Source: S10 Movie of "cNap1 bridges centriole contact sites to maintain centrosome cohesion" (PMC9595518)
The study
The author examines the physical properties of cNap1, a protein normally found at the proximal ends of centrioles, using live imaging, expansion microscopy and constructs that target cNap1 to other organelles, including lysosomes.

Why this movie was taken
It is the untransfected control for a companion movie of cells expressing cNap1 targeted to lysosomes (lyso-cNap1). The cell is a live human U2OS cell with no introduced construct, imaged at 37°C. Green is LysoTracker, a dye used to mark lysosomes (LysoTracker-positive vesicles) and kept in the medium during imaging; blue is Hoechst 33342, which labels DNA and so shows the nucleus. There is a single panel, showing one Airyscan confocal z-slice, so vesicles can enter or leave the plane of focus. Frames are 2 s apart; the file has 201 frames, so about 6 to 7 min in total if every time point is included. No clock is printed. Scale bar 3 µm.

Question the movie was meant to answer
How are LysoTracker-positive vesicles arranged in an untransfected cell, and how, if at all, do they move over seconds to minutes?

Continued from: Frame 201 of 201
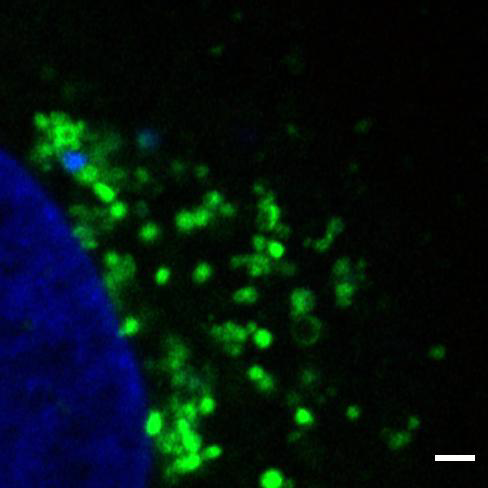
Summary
In this untransfected U2OS cell, acidic late endosomes and lysosomes retain LysoTracker and are densest beside the nucleus. Known transport uses dynein inward and kinesins outward along microtubules (PMC9452499); neither is marked here. Over roughly 400 s, most lysosomes jostled locally (median net shift about 0.65 µm in 50 s, with about a quarter exceeding 1 µm), with occasional bursts. One travelled more than 6 µm along the nuclear edge in two bursts (about 102–118 s). By about 164 s, another had run about 3 µm inward and met a large, dim endolysosome, which shifted and stretched. Others reversed within seconds (about 174–198 s), ran about 5 µm to a cluster (by 324 s), continued outward to a rosette (330 s), then stepped back (about 336 s). Another ran nearly 5 µm outward at the end (about 392–400 s). Contacts repeatedly formed and broke; neighbours pivoted, departed or occasionally seemed to move together. The rosette lasted, and the endolysosome's contact kept re-forming after brief gaps (about 268–272 and 286–288 s), but lysosomes did not gather into one mass. Weak contacts, crowding and intermittent motor pulling probably explain this. In HeLa cells, lysosome–lysosome tethers last about a minute and mostly end in untethering rather than fusion (PMC9437119), which fits. LysoTracker signal rose by about 60% while nuclear Hoechst stayed level, so brightness changes need caution. One slice cannot firmly establish fusion, division or tubule formation.

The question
LysoTracker-positive vesicles are arranged as single lysosomes and loose local groups, concentrated near the nucleus and sparser outward (frames 1 and 201). They mostly jostle, with pauses, reversals and short runs (frames 52–60, 88, 100, 138 and 163–172). Groups can persist while members rearrange, as in the rosette, or dissolve, as when the row nearer the nucleus broke up (frames 154–166). The movie answers this clearly for the visible part of this cell and slice. In the lyso-cNap1 companion movie, by contrast, most LysoTracker signal sits in compact masses beside the nuclei, and the same tracking gives a median shift of only about 0.2 µm in 50 s, with about a tenth exceeding 1 µm. That contrast supports an effect of lyso-cNap1 on both arrangement and motion, but each movie is a single field and gives no measure of variation between cells, and vesicles leave focus.

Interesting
1. The dim endolysosome met its bright neighbour at about 164 s and stayed with it to the end, yet visible gaps opened twice for a few seconds and closed again. In the first it rounded up as a small docked vesicle also came off, so its contacts were deforming it. A slack tether without full fusion is possible; I am confident of repeated re-contact, less of tethering. Volume imaging with a luminal-dye exchange assay and depletion of the HOPS tether would test it.

2. LysoTracker signal overlapping the brightest Hoechst-containing vesicle rose by about half, but the whole field rose by about 40% over the same period, so there is little sign that this vesicle selectively acidified or received lysosomal content. The general rise could be ongoing dye uptake, falling pH or more lysosomes in the slice; uptake is my best guess, with moderate confidence. A ratiometric pH probe, a pre-equilibrated dye control, a second DNA marker and a no-Hoechst control would separate these.

3. The rosette persisted around a ring-like profile throughout while its members rearranged. Its centre may be an organelle that holds lysosomes; persistence is clear, the cause is not. Membrane, ER and actin markers could identify it, and acute microtubule or actin disruption could show what maintains it.

